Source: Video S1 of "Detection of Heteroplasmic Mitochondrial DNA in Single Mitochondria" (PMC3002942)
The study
The authors work on a way to take individual mitochondria from single human HL-60 cells (promyelocytic leukaemia line, cell diameter about 10 µm) with lasers and a glass femtopipette tip, for later analysis of the mitochondrial DNA.

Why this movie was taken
It illustrates the handling procedure on one cell settled on a coverslip in isotonic PBS. Mitochondria are stained with Mitotracker Green FM. Three lasers share a 100x objective: a pulsed 355 nm UV laser to open the cell, a 1064 nm infrared tweezer fixed at the middle of the screen, and a 488 nm laser to excite the dye. The stage is moved, so the background can shift. Views are either bright field or, with that light blocked, dark fluorescence views. Title cards with schematic drawings and on-screen captions are included; the drawings are not data. The film is time-edited, so playback is not continuous real time. A date and clock are printed in the camera view (27 March 2007). Camera rate 15 Hz; no scale stated.

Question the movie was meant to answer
What happens to the cell and to a particle at the trap position during the procedure, and where is any fluorescence relative to the pipette tip?

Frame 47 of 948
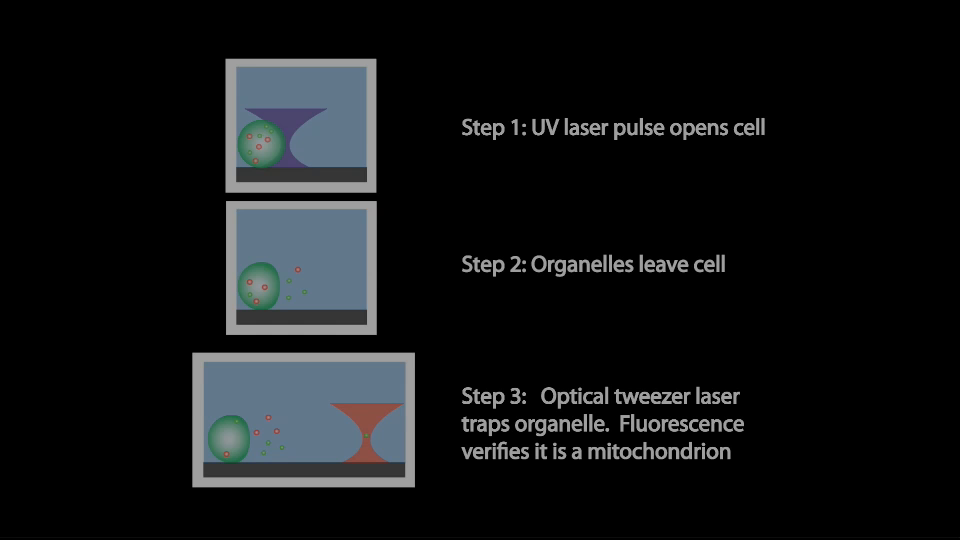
The system is a single HL-60 cell, a human promyelocytic leukaemia line that normally grows in suspension, here settled on a coverslip in isotonic PBS. Within its roughly 10 µm, a plasma membrane and the underlying actin cortex enclose a large nucleus and a thin, crowded cytoplasm. Mitochondria there are normally held and moved by the cytoskeleton while they make ATP, and each carries its own small genome, often in several copies, which is why the authors want single organelles. Mitotracker Green FM accumulates in mitochondria and binds mitochondrial proteins, so its signal should distinguish a mitochondrion from a granule or lysosome of similar size in bright field; it is a weak guide to whether the organelle is still energised.

The experiment asks whether a UV pulse can breach the membrane locally so that organelles escape, and whether the infrared tweezer can then hold one that the dye identifies as a mitochondrion. Isotonic saline should limit osmotic swelling, though PBS differs from cytosol in its ions, so released mitochondria may not stay healthy.

No living cell is visible yet: this card only draws the plan of opening, organelle exit and trapping, so the cell's real state and response remain unknown.

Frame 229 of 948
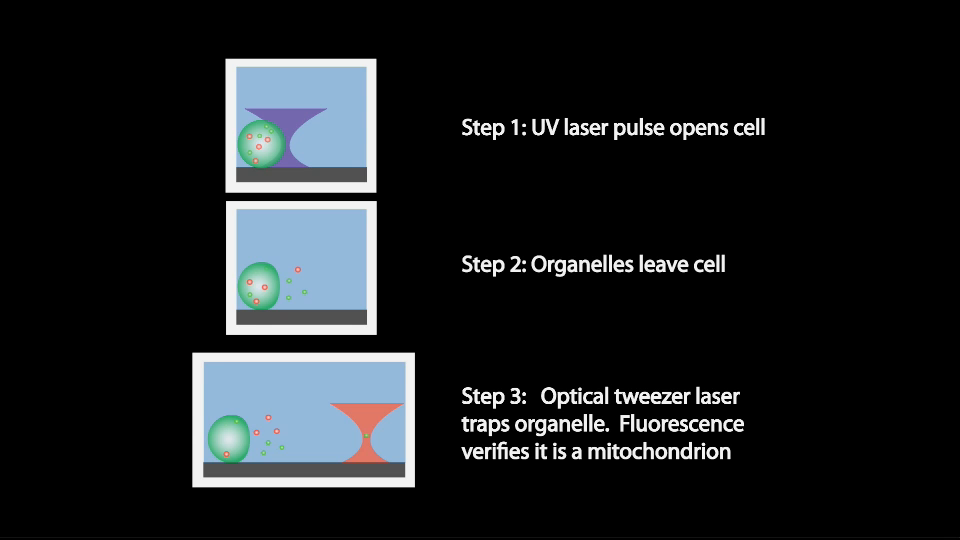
No cell has been recorded yet, so nothing about the HL-60 cell's response can be read from this interval: the same drawn plan stays up.

The drawing does make predictions that the real cell can test. It places the UV focus at the cell's edge, which would wound membrane and cortex locally and probably spare the nucleus. It also shows two kinds of organelle escaping, and a trap holding one of them well away from the cell. An infrared tweezer holds any small body with a higher refractive index than the saline, so a granule or membrane vesicle could be caught as readily as a mitochondrion; only Mitotracker signal at the trap would separate them. Mitochondria are drawn as loose dots, but in many living cells they form tubules tied to microtubules, so release may require them to break or detach first.

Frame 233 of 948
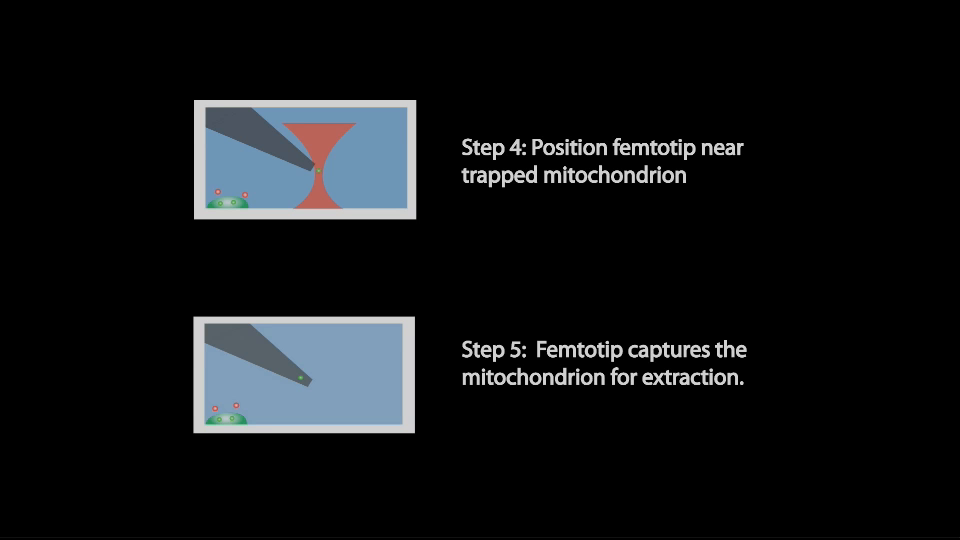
Still no living cell has been recorded; the plan now moves on to its last two stages, so the HL-60 cell's response remains unknown. The drawing has a glass tip brought up to the trapped mitochondrion, then shows the organelle inside the tip with the trap gone.

Away from the cell, the mitochondrion would have no cytoskeletal tethers, so the trap and then suction would control its position. Its two membranes need to stay intact enough to keep the mtDNA, which sits in the matrix as protein-packed nucleoids. A mitochondrion is soft and often about half a micrometre wide, so it could probably deform into a narrow opening, but it could also rupture or stick to the glass outside. The useful test is therefore whether the Mitotracker signal leaves the trap position and then moves with the tip, although even that may not separate capture inside from adhesion outside.

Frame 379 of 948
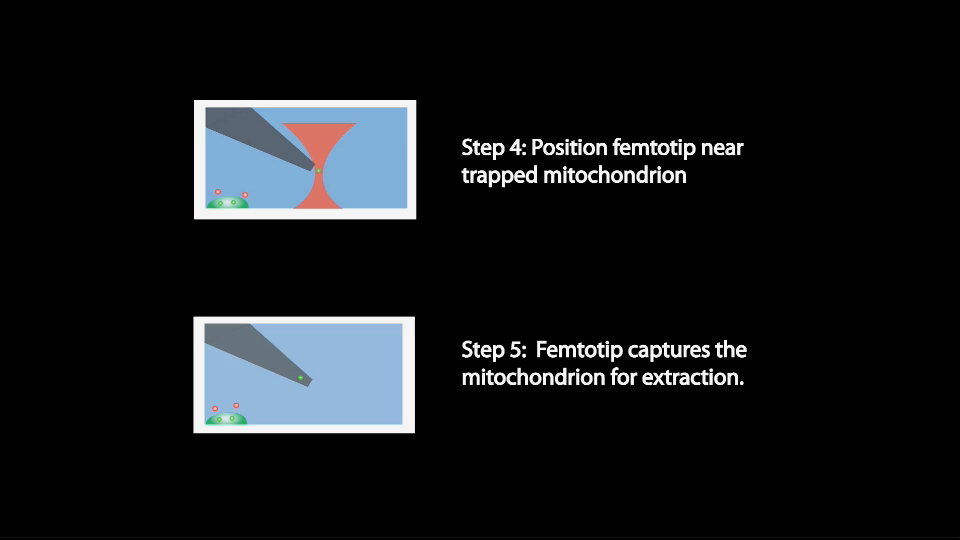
The HL-60 cell still has not been recorded, so this interval adds no evidence about its response; the same drawing of tip approach and capture simply stays up.

The drawing does assume something the real cell may not do: after losing organelles, it keeps its domed shape and holds its remaining mitochondria in place. In other wounded animal cells, calcium entering through the breach triggers vesicle fusion and cortical repair that can close small holes within seconds to minutes. If this PBS was made without calcium, as many recipes are, resealing would probably be poor. That would favour organelle escape, but would also let ATP and soluble proteins leak out. The real cell could therefore swell, bleb or collapse rather than stay as drawn, and its outline after the UV pulse will be worth following alongside the trapped particle.

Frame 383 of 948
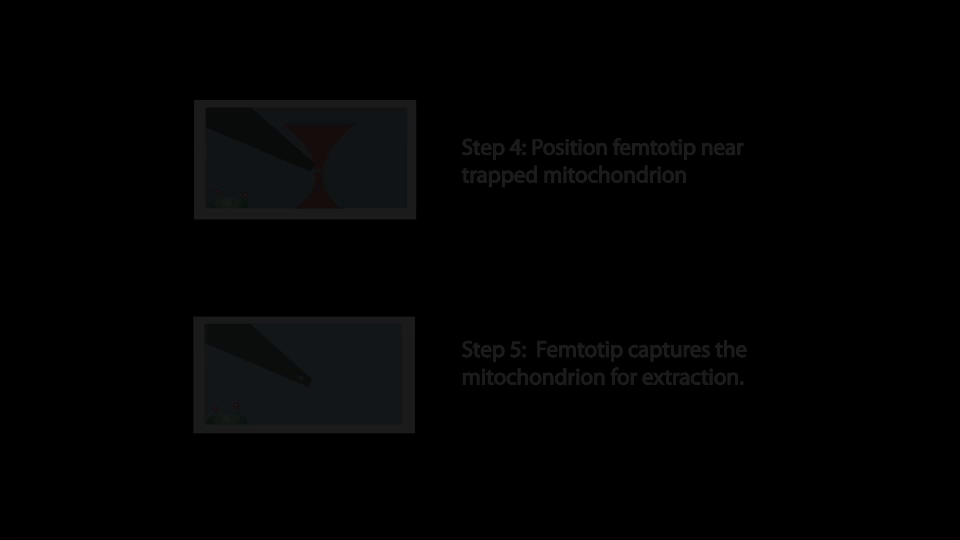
The HL-60 cell still has not been recorded: the drawn plan only fades out here, so the dimming is an edit and says nothing about mitochondrial dye, bleaching or organelle loss.

As the plan closes, one of its assumptions deserves care. It marks each released body as a mitochondrion or something else from the start, whereas in bright field the real cell will offer only small refractile particles. A promyelocyte-like cell such as HL-60 is known to carry many azurophilic granules, lysosome-related bodies packed with myeloperoxidase and proteases, some of them close to a mitochondrion in size. If the UV pulse opens the cytoplasm, granules will probably come out alongside mitochondria, and any that rupture could release enzymes that damage nearby organelles. A particle held at the trap should therefore count as unidentified until a dark view shows Mitotracker signal in it.

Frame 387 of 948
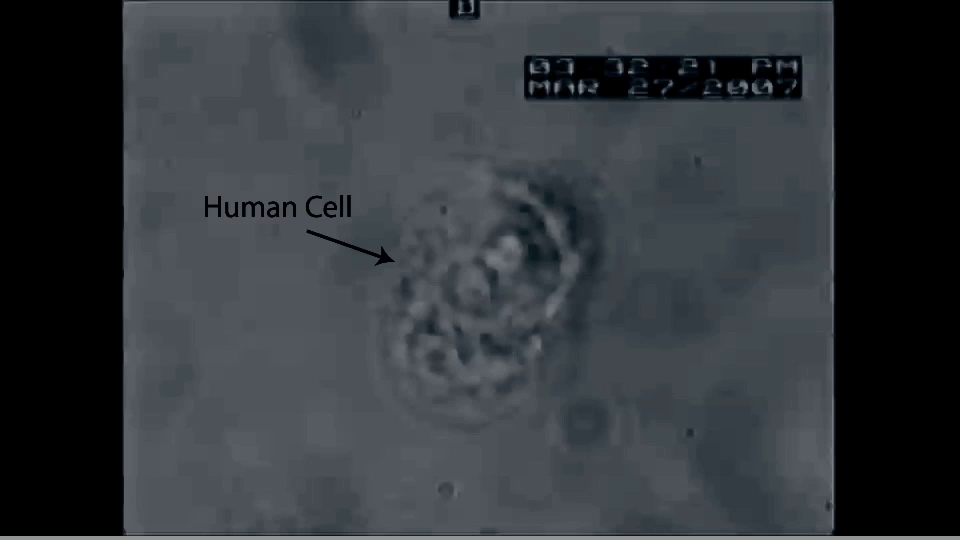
The HL-60 cell now appears for the first time, as one compact, slightly oval body on the coverslip that still holds dense contents together. Bright-field contrast comes from refractive index, so the coarse grain packed inside it probably combines granules, vesicles, mitochondria and nuclear texture. The larger rounded bodies near its middle can't be named without Mitotracker signal, and no clear nuclear envelope stands out.

The cell shows a crisp, shaded edge on one side and a faint, pale margin on the other. This could reflect a domed cell partly out of focus, or early blebbing, so its outline alone doesn't prove an intact membrane. No plume of organelles is leaving it, although a small ring-like body lies nearby and could be debris or a vesicle.

The cell lies across the fixed trap position, with no isolated particle held there and no pipette tip visible. This view therefore serves as the baseline for judging any wound.

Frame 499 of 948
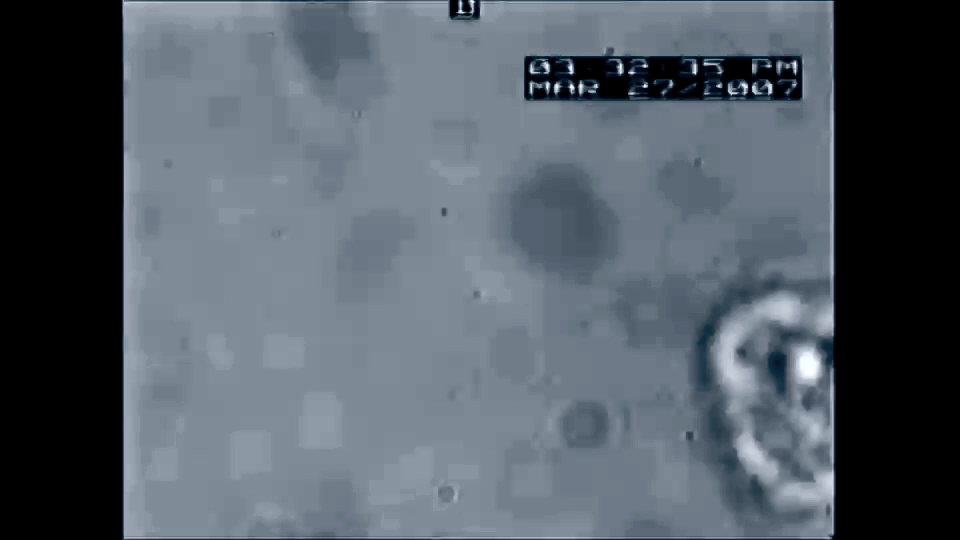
The HL-60 cell has reportedly been opened by the UV pulse, yet it keeps most of its contents, and the moment of wounding can't be picked out. While the caption is up, the focus sweeps through the cell, so its granular contents give way to dark, rounded bodies and then to a strong refractile rim. No flash or burst of organelles is seen.

The rim looks notched on the side facing the captioned "Mitochondrion", which would fit a local breach in membrane and cortex. However, that small free body, about 2 µm outside the cell, turns from dark to bright as the rim thickens. A released organelle and a whole cell rim changing together points to focus, so the notch is weak evidence of damage. Without Mitotracker signal the body could equally be a granule.

The cell then ends up farther away through stage movement, not crawling, with some nine seconds cut out. The ring-like body I suggested might be debris or a vesicle, a larger blurred oval and a tiny speck at the trap all stay put while the cell moves, so they are probably dirt in the optics and nothing is yet seen held.

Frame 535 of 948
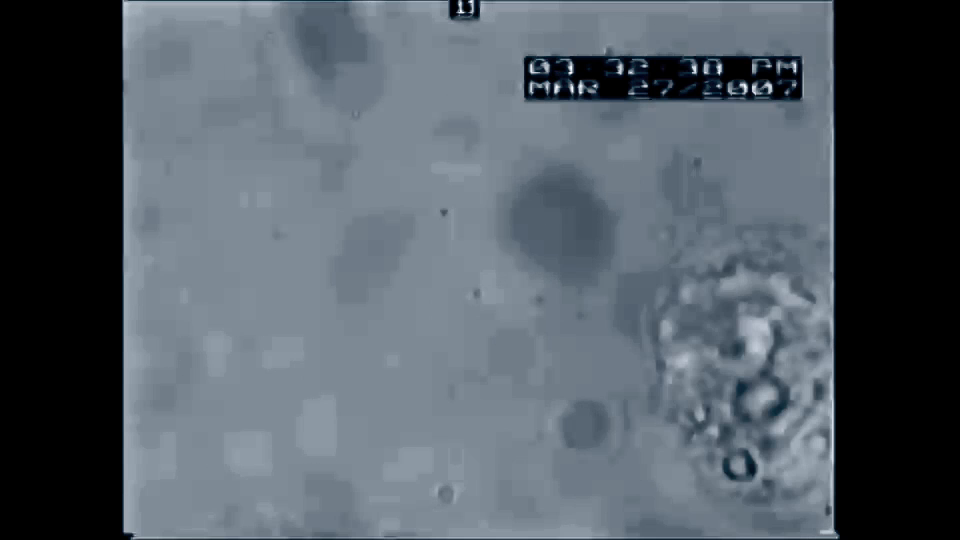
The wounded HL-60 cell still holds together, and a small free body now lies clearly outside it, about 4 µm from its edge, as a released organelle would. As the focus comes into its plane the body turns from bright to dark, in step with the fading of the cell's thick rim. Refocusing therefore explains most of the change to loose grain and thin margin, and continuing damage isn't shown.

The body stays with the cell's surroundings but jitters by roughly half a micrometre relative to the cell. That fits Brownian motion of something no longer rigidly tied to it, though a slack tether isn't excluded. Across the preceding cut I can't prove it is the particle captioned earlier, and without Mitotracker signal it could be a granule.

Two ring-edged bodies sharpen near one end of the cell. At about 1.5–2 µm they are too large for typical single mitochondria and are probably vacuoles, blebs or swollen organelles; similar large bodies were seen as the focus swept the cell earlier, so they needn't be new.

The cell's brief exit and return reflect stage movement. By the end the stage carries cell and free body toward the trap together, with nothing captured yet.

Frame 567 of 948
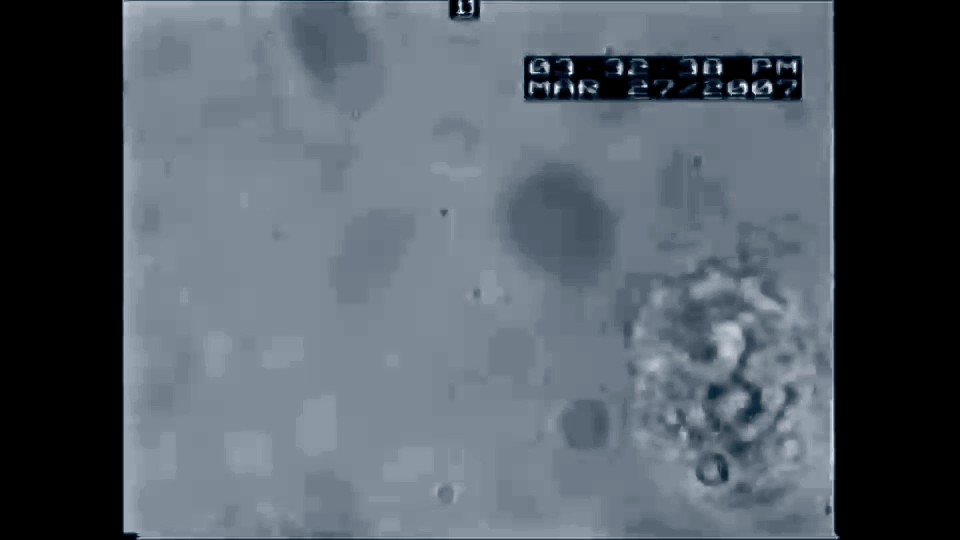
The wounded HL-60 cell keeps its shape and contents while a small body it has probably released is brought toward the infrared trap. The caption places this "Mitochondrion" outside the cell and about 2 µm short of the trap, judged against a 10 µm cell. As the view resumes, the cell and the particle shift toward the trap by nearly the same distance, which is stage movement, and the particle ends about 1.4 µm short. The cell's large vesicles keep their arrangement, so there is no new rupture or collapse within this clock second.

An infrared tweezer pulls strongly only close to its focus, so an organelle this far out would be expected to follow the saline and the stage, as it does here. The fixed speck inside the captioned trap was there before and is probably dirt in the optics, so it should not be taken for the organelle.

The particle grows fainter but can still be made out at the end, so it has neither been drawn in nor lost. Capture hasn't happened yet, and without Mitotracker signal the particle's identity rests on the caption.

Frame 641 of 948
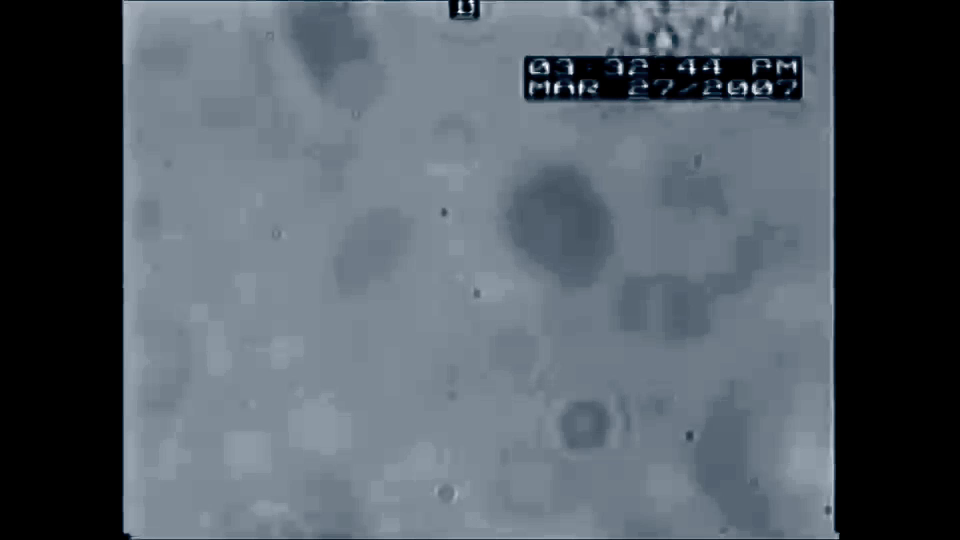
The body released near the wounded HL-60 cell now parts company with it at the trap, the first bright-field sign of capture. At first the stage carries both together and the body passes about 1 µm to one side of the trap. Within about a third of a second it then shifts some 0.7 µm while the cell barely moves. It drifts into the fixed speck at the trap, and remains beside it as the cell starts to leave. That fits a small refractile organelle pulled by the light gradient and free of any strong tether to the cell. It stops being distinguishable before the caption's claim "Mitochondrion Captured" has run its course, either masked by the speck or held slightly out of focus, so lasting capture and identity still need Mitotracker signal.

The cell is carried off as one piece until little of it remains in view. A smooth, pale contour about 2–3 µm outside its granular cytoplasm travels with it. It is probably a bleb, membrane lifted off the cortex and excluding organelles. No such broad contour stood on that side in the first views, so it may have formed after the wound, though defocus could have hidden or exaggerated it. No trail of organelles is seen behind the cell.

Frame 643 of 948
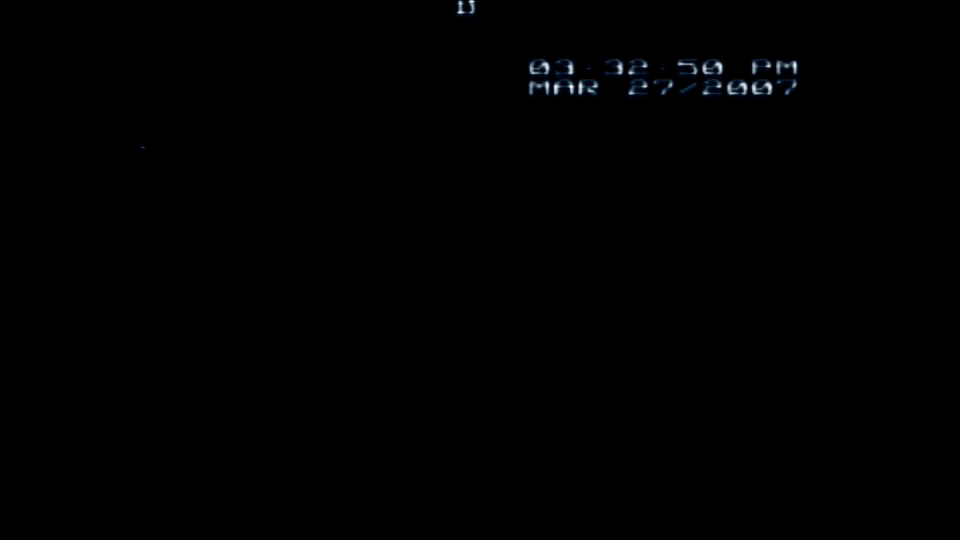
The test that could identify the trapped body has begun, but no mitochondrion shows itself yet. With the bright-field light blocked, there is no visible Mitotracker signal at the trap. The lone faint speck lies far from the trap and is probably a camera defect.

This darkness doesn't yet count against a captured mitochondrion. The part of the stained HL-60 cell last seen at the edge of view is also dark, so the 488 nm laser may simply not be on. However, that laser may light only a small area, and the cell may have left during the six seconds cut here, so it is a weak control.

Mitotracker Green attaches to mitochondrial proteins, so loss of membrane potential after release would probably not erase the signal at once. If the trap stays dark once excitation is clearly on, a granule, a bleached or poorly stained mitochondrion, or an empty trap would become more likely.

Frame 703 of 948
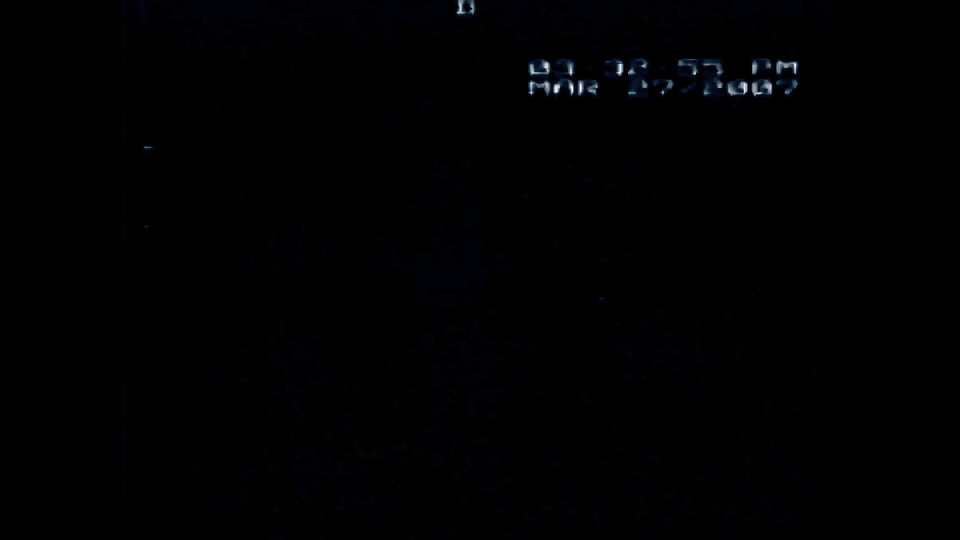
The trap now holds a body carrying Mitotracker signal, the first direct support that the HL-60 cell released a mitochondrion and that it was captured. A single compact spot lights up at the trap, goes dark, and returns at the same place within about a second, then goes dark again. Its return rules out bleaching or escape as the cause of the first dark phase, so the 488 nm light is probably being switched on and off. This also supports reading the earlier darkness as laser off.

The brighter second flash isn't evidence of energising, because background noise rises too, suggesting higher camera gain. The round shape could mean a rounded mitochondrion or fragment, but a short tubule aligned along the trap beam would look similar. Granule autofluorescence or scattered laser light is less likely but not excluded without an unstained control. Retained dye doesn't show that membrane potential or mtDNA survived.

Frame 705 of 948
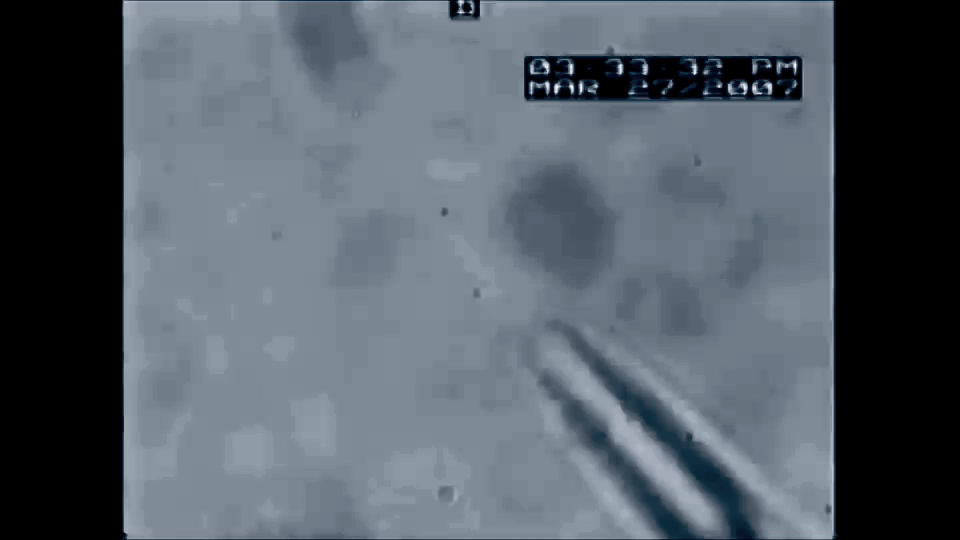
The trapped, Mitotracker-positive body, probably a mitochondrion, now faces the capture step, with the glass tip brought within a few micrometres of the trap but not visibly touching what it holds. The clock advances by 37 seconds across the cut, so neither the tip's arrival nor the organelle's behaviour in between was recorded. Bright field can't confirm the organelle is still held, because only the small fixed speck shows near the trap.

The wounded HL-60 cell is out of view. The blurred dark bodies around the tip hold the same places they had while the cell was carried past them, so they are probably dirt in the optics rather than cells below, and they say nothing about how high the organelle is held. The glass looks thick and soft-edged, so its end probably lies outside the focal plane.

While waiting in PBS, a mitochondrion lacks cytosolic fuel and ADP, so its energised state is doubtful, though mtDNA could remain inside if its membranes hold. Flow into or out of the glass could now pull it in or push it from the trap. No uptake is visible yet.

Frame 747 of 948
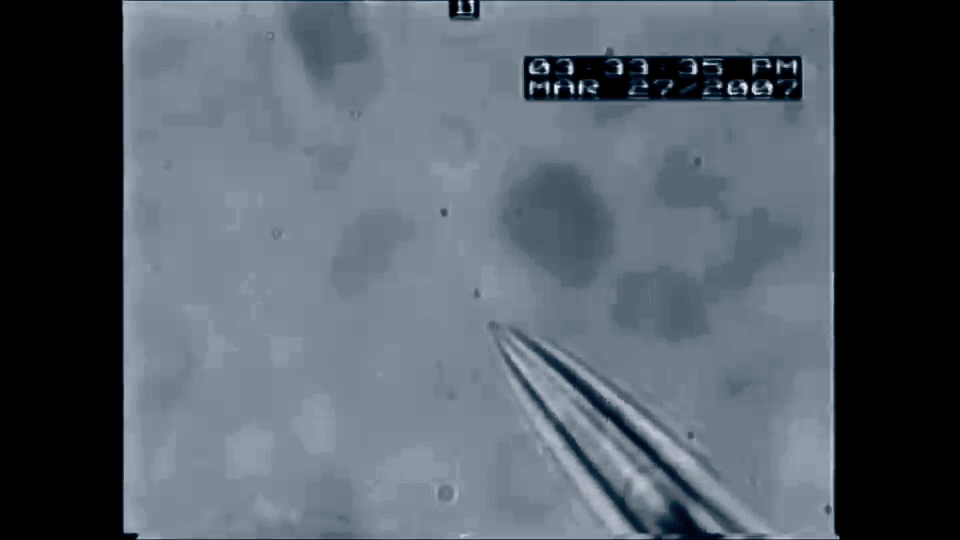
The trapped body, probably a mitochondrion, is now being approached, but no uptake is visible. Over about three clock seconds the glass tip first sharpens almost in place, then slides about 2 µm along its own axis toward the trap, stopping roughly 2 µm short. The sharpening probably means the tip was lowered into the plane of the trap, although the surrounding blurred bodies are fixed in the optics and can't rule out a focus change. The tip I called close to the trap was therefore still out of plane.

This closeness matters because suction into a narrow opening weakens steeply with distance, so the organelle must be almost at the mouth before flow can overcome the trap. No free particle streams toward or away from the tip, giving no sign of strong flow. The organelle itself can't be seen where its Mitotracker signal lay, so bright field doesn't show whether it is still held.

A dark dot appears at the tip's end once it sharpens. It forms well short of the trap and moves with the tip, so it is more likely the glass mouth, a diffraction edge or stuck debris than the organelle.

